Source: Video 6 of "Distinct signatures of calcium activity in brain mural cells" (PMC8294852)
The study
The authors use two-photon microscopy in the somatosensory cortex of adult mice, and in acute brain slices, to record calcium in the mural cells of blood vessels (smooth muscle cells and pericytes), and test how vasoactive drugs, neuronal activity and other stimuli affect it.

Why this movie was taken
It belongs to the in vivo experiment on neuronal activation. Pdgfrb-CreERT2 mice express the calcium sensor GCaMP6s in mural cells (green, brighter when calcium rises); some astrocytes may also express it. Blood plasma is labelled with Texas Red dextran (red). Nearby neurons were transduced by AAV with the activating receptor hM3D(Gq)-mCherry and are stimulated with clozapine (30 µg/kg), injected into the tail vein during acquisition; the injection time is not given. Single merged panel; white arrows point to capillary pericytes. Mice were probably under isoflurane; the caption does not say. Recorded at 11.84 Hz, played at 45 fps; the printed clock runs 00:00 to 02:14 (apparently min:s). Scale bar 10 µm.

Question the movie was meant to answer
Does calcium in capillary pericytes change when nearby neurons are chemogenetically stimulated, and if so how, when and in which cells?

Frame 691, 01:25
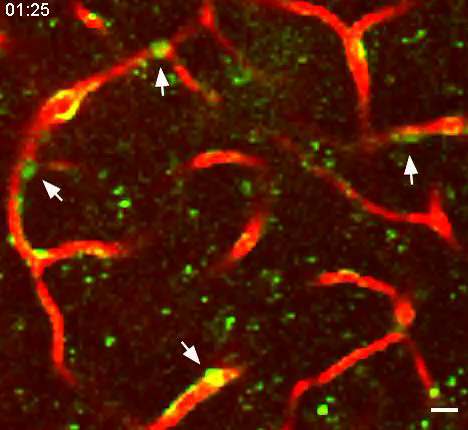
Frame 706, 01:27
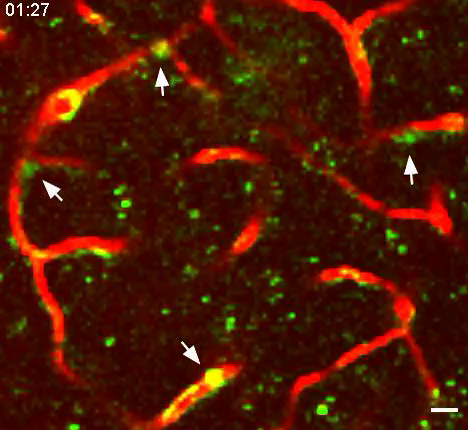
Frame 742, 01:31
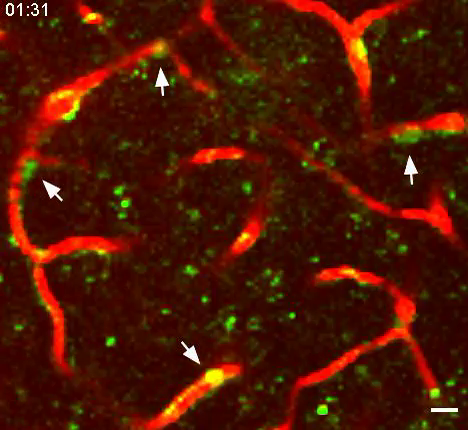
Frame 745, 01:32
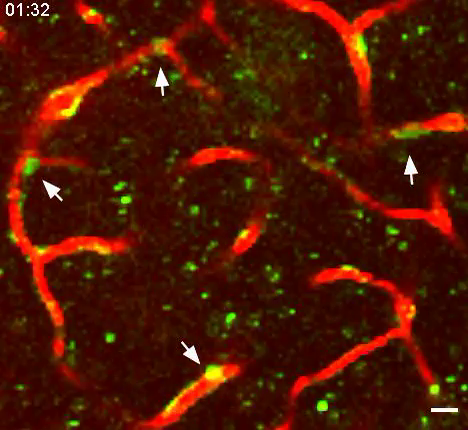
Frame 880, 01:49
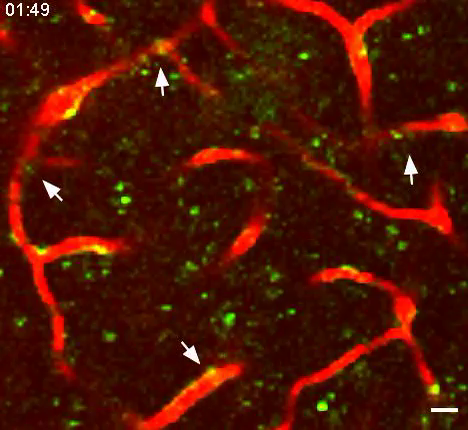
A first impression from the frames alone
Single surge in a possible astrocyte as pericyte calcium falls. Seen: the diffuse signal rises about threefold at its centre at 01:36-01:39 and is spent by 01:45, while the lower soma drops and the left-hand and right-hand somata nearly vanish. The surge starts a few seconds after the tissue jump at 01:32. Inference: an astrocyte may respond to transmitter from activated neurons and relay to vessels. Alternatively, movement or arousal may cause both the jump and the surge, since noradrenaline released on arousal is known to raise astrocyte calcium. The event occurs once, so the coincidence may be chance.

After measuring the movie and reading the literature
One astrocyte-like cell flashes as pericytes fade
After the neuron-activating drug, one astrocyte-like cell in one movie shows a single five-second calcium flash when five of five measured vessel cells have already lost at least half of their calcium signal, so the flash is unlikely to have started the loss, and it may be chance.

What this movie cannot test comes first: it holds one surge, in one cell, with no vehicle trial and no astrocyte marker, so cause and mechanism stay open, and chance is as likely as a response.

The first reader saw a diffuse green area flare as pericyte calcium faded after clozapine, and proposed an astrocyte that might relay neuronal activity to vessels, or an arousal response linked to a tissue jump.

The flare is real. Core fluorescence rises 2.5-fold in a shift-corrected region, about 24 SD above its earlier fluctuation, starting at 95.3 s and peaking at 97.5 s; it is half gone by 100.5 s. Red signal, image position and fifty other bright spots stay stable, and the pixels are not saturated. The bright part is soma-sized, 11 x 5 µm, within a faint cloud about 20 µm in radius. This resembles the SR101-verified astrocytes of the same line; for this cell the identity is inferred.

Two parts of the finding fail. There is no tissue jump at 01:32: the picture flips by about one camera pixel many times, the last before the flare at 90-91 s, which fits steps of the drift alignment in the Methods. And the flare does not lead the pericyte fall: at its onset 5 of 5 measured mural cells were 53-86% of the way down.

Some measurements cut against a clean order. The core shows a smaller rise at 86-92 s; one of five cells, the lower soma, drops fastest during the flare; three drop steeply less than two seconds before it. Some capillaries lose red area while others gain, so slow depth drift may add to the dimming and blur the percentages. This surge is unlikely to have started the fall; a contribution to its last part is not excluded.

The paper does not mention astrocytes under clozapine; Figure 5 and both supplements plot only mural cells. Figure 6E shows the opposite pairing under hypoxia, pericytes silent and a nearby astrocyte bright. Late, patchy astrocyte calcium after vasodilation is established, as are spontaneous astrocyte events in anaesthetised cortex. What is left as new is a single brief example under neuronal chemogenetic activation.

A test would image separate astrocyte and mural sensors over repeated clozapine and vehicle injections, inside and outside the transduced area, with breathing and movement recorded.

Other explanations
1. This surge starts the pericyte fall: about 3%. Against: 5 of 5 cells are 53-86% down at onset. For: 1 of 5 (low soma) drops fastest during it, and a smaller core rise precedes it at 86-92 s. Contribution to the last part of the fall, or by other unseen astrocytes, is not excluded.
2. Spontaneous event, chance timing: about 45%. For: 1 event in 134 s; spontaneous astrocyte spikes occur in vivo at ~0.12/min in active cells (juvenile rats, urethane; longer events). Against: the only large one falls after clozapine; but most of the movie does.
3. Arousal or movement with noradrenaline: about 10%. The claimed jump is absent at 01:32. Flips at 74-91 s do show underlying slow drift, and there is no pupil or body record, so it is not excluded.
4. Focus or motion bringing a bright object into plane: about 3%. Against: stable red, position and puncta during the event. Slow depth drift earlier in the movie is possible.
5. Not an astrocyte (other Pdgfrb-lineage cell, or mural cell out of plane): about 10%. Against: diffuse territory, not along a vessel.
6. Hypoxia or apnoea after injection, as in the opposite-sign pair of Fig 6E: under 5%. Against: ~5 s and mostly in the core, against a territory-wide rise in a 30-s average there. No breathing data.

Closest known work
NEAREST: PMC8294852 (source, opened): same mouse line, astrocyte rise with pericyte fall, under hypoxia, territory-wide. Left as new: one such event, brief, under neuronal hM3D(Gq) activation, with its order relative to 5 mural cells.
PMC7758506 (opened): delayed astrocyte calcium following vasodilation in awake mice, in 68% of somata, inconsistent between neighbours. Same: late, patchy. Differs: whisker stimulus, repeated trials, no pericyte calcium.
PMC9780254 (opened): most delayed astrocyte calcium rises after dilation begins, and astrocytes amplify only the late phase of sustained dilation; a small ultrafast class precedes dilation. Differs: arterioles; Gq-DREADD in astrocytes.
PMC387267 (opened): spontaneous astrocyte events in anaesthetised rats; bicuculline raises the share of spiking astrocytes from 11% to 24%. Differs: dye, juvenile rats, longer events.
PMC10089924 (abstract opening only): astrocyte calcium and noradrenaline.
My 10 searches returned no paper imaging astrocyte and pericyte calcium together under neuronal hM3D(Gq) activation; the search covers titles and abstracts of open papers only.

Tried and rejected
Whole-frame registration was biased by the fixed arrows, so arrow-free patches were used. Brightness change, saturation, and abrupt focus or motion change tested and rejected for the event window. Slow depth drift across the movie not rejected. Earlier surges in the core: only minor peaks up to 54.5 in the registered region, plus the small rise at 86-92 s. Capillary width: red area changes gradually, no step at the surge. Five other movies: too tightly framed on vessels to be controls. Not run, for lack of calls: the sensitivity of the percentages to the chosen reference windows and the onset of the secondary spot.

